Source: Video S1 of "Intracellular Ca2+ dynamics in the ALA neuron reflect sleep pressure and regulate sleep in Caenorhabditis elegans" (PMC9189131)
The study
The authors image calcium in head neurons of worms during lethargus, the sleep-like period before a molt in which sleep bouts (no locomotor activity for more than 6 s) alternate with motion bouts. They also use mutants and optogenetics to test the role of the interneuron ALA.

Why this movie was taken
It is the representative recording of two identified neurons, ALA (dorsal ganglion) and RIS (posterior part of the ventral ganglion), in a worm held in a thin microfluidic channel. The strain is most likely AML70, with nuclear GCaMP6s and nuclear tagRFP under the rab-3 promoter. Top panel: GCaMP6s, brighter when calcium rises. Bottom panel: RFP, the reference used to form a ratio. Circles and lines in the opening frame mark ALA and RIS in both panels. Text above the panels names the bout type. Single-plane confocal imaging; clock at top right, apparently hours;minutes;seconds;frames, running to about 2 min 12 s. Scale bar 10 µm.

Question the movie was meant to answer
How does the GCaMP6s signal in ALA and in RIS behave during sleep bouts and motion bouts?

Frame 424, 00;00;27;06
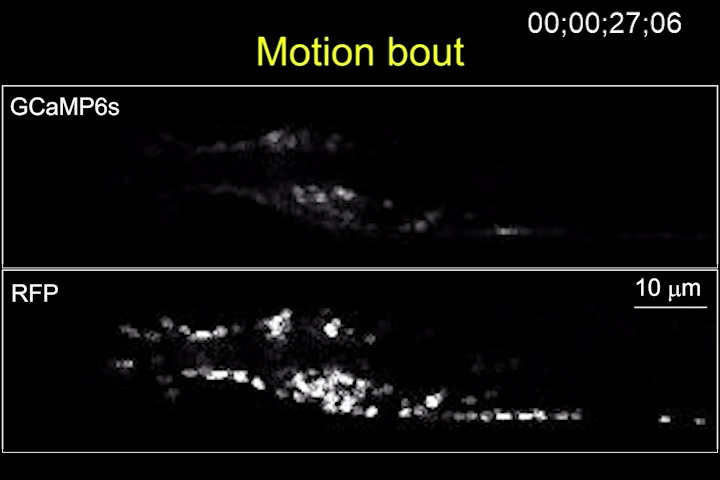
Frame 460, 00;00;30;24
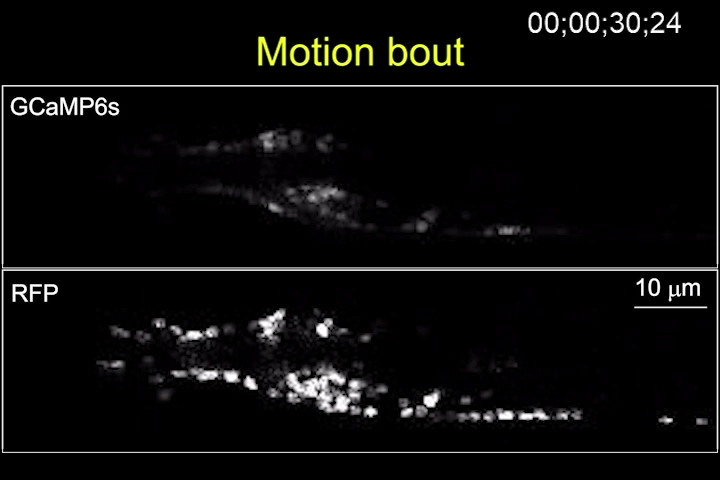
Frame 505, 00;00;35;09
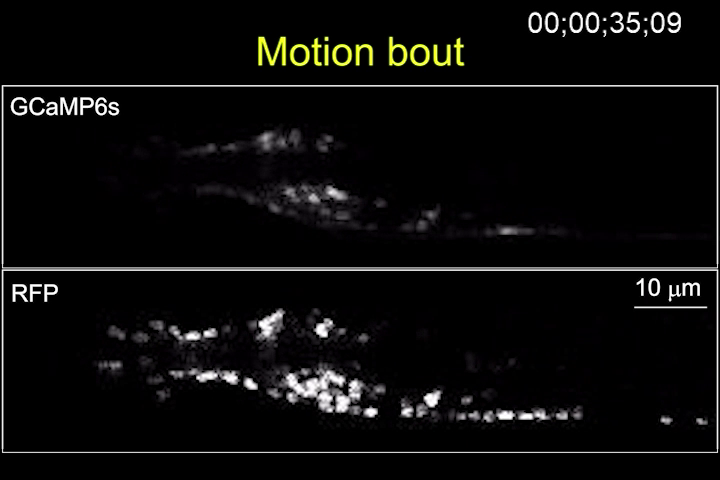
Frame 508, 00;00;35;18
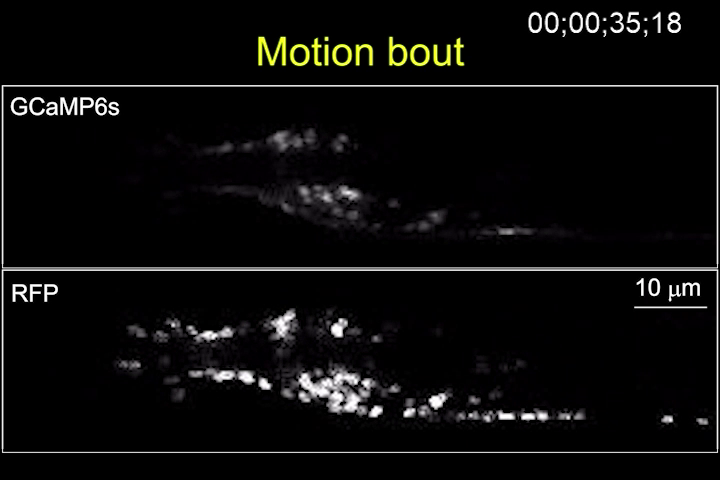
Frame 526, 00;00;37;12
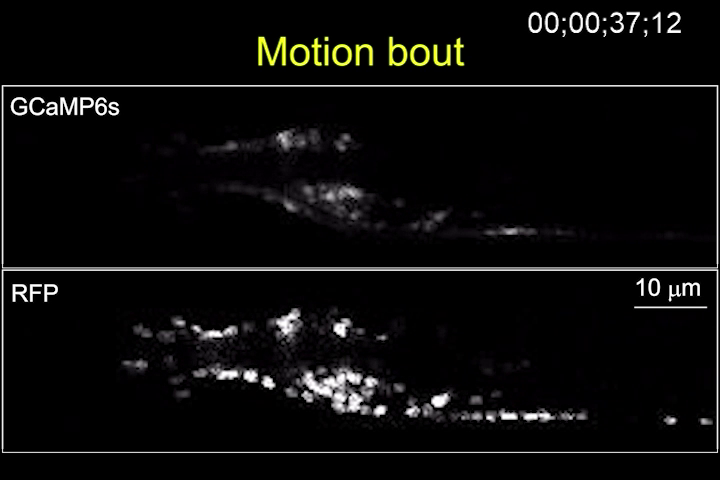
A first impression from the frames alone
ALA calcium builds up slowly over the motion bout, then runs down for over a minute of sleep, so two sleep bouts have different ALA levels. Frames: ALA GCaMP6s is near baseline in the first sleep bout and starts to rise at about 28 s, after the head first moves. It climbs through pauses and holds to almost three times its sleep level, with no step at single retractions. It does not drop at sleep onset and is still above its first level at 132 s. Once the neighbouring nucleus fades, ALA stands alone, so the slow tail is its own. Known: GCaMP6s decays within seconds, too fast for a tail of more than a minute, and ALA answers strong touch with prolonged calcium rises. Inference: ALA may integrate recent movement or wakefulness and carry a trace into sleep, which could set the depth or length of the next bout. The second bout, with high starting ALA, lasts over 80 s without waking.

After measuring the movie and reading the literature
Sleep neuron charges during movement, drains during sleep
In a drowsy worm the neuron ALA gets almost three times brighter over one burst of movement and then dims only slowly through the next sleep, which is what the source paper itself reports and plots.

What this movie cannot show comes first. It holds one motion bout of one animal, followed by a sleep bout cut off by the end of the recording. It cannot test whether ALA's level at sleep onset sets how long or how deeply the worm sleeps, nor separate arousal from mechanical strain.

What is seen is clear. The circled ALA nucleus sits near 30 units in the first sleep stretch, reaches 86 just as the second sleep bout begins, and is still 46 at the end. The nucleus beside it, measured apart, is back at baseline from about 90 s, so it does not make the tail. In long still windows, unclipped red reference pixels stay within about 15%, and the ratio goes from 0.25 to 0.645 and ends at 0.38.

Is the tail merely a slow nuclear sensor? Of 17 nuclei that rose with motion, ALA fell most slowly: 36.9 clock seconds to half, against 1.5-15.3 for the other 16. So the sensor alone is unlikely to explain it, though the authors note that it adds delay. ALA is not the only cell still raised a while into sleep: 10 of 46 peaks were.

Two parts of the first reading need correcting. ALA is not blind to single movements: 3 of 5 tested were followed by a step, and neither pause by a rise. The steps are suggestive only. The red reference dips by about a third in retracted windows, the windows hold few frames, and a straight ramp fits the whole bout as well. And the clock runs about 1.55 times fast, so the real decay constant is about 67-93 s.

None of the main finding is new. The source paper's title and abstract state that ALA calcium reflects sleep pressure, and Figure 1C plots this very event, with the same 2.8-fold rise, steps and slow fall. It also shows that the first sleep bout had long been drifting down, so much of the contrast between the two bouts is timing. Figures 2 and S1D repeat the pattern, Figure 3J links motion to later sleep, and Figure 4 shows that ALA activation shortens motion. Minutes-long ALA calcium after strong touch was known.

Small points remain. The abstract's 'rapidly decayed' fits this animal poorly. The row boxed as ALA in Figure 1B does not look like the ALA trace in 1C (by eye). And no figure relates ALA at sleep onset to the next sleep bout; the deposited traces might.

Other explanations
1. Nuclear GCaMP6s lag: contributes (cytosolic ALA sensors fall more steeply, Fig 2J and S2H), but 16 of 16 other risers fall faster. As the whole explanation 0.12. 
2. Focus or position: the head ends 9-11 px from its start, one nearby RFP nucleus is about 25% brighter afterwards, and ALA's RFP rim dips by about a third in retracted windows. This can distort the apparent steps, but not a two- to three-fold rise that lasts through still sleep with the rim within about 15% and is in the authors' ratio trace. 0.03 as main cause; it could bias the 1.5x residue. 
3. Light from the neighbour: excluded for the tail; it is at baseline from about 90 s. 
4. Mechanical strain in the narrow channel: ALA is a high-threshold mechanosensor with minutes-long calcium responses, and 3 of 5 movements are followed by a step. About 0.4; the source paper offers it too; untested. 
5. Generic slow clearance not tied to sleep pressure: ceh-17 ALA transients fall slowly without coupling to motion (Fig 3A, S3A), VA2 falls slowly in some animals (Fig S2B), and other unidentified peaks stay raised for a while here. About 0.4 as the reason for the tail's shape.

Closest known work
Nearest: PMC9189131 (opened; source): same neuron, same recording, same rise and fall, same sleep-pressure reading. Left over: no direct plot of ALA level at sleep onset against next sleep length. 
PMC3878553 (opened, passages): strong touch raises ALA GCaMP3, which falls to 200% by 100 s (anterior) and does not return to baseline within 5 minutes; so a tail over a minute is known for ALA. Differs: imposed stimulus, not spontaneous motion in lethargus. 
PMC4273442 (opened, passages): motion and following quiescence durations correlate in undisturbed lethargus (R=0.47), and a motion-generated pressure is proposed; behaviour, no ALA result in the passages returned. 
PMC7053779 (opened, passages; abstract from the search): wake-active locomotion neurons depolarise RIS to start sleep; same idea, different neurons.

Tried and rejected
Whole-disk RFP ratio: half the core is clipped; replaced by rim pixels, which in turn proved unreliable while the head is retracted. My first statement that the rim stays at 121-139 holds only for long still windows; the full range is 91-147. Neighbour bleed-through as the tail: rejected. Bleaching: RFP total is flat at 12.9-13.3 outside movement. Clock as real time: rejected. A clean staircase: not proven. ALA as the only nucleus still raised in sleep: rejected, 10 of 46 peaks are. Repetition in other movies: none has calcium time series.

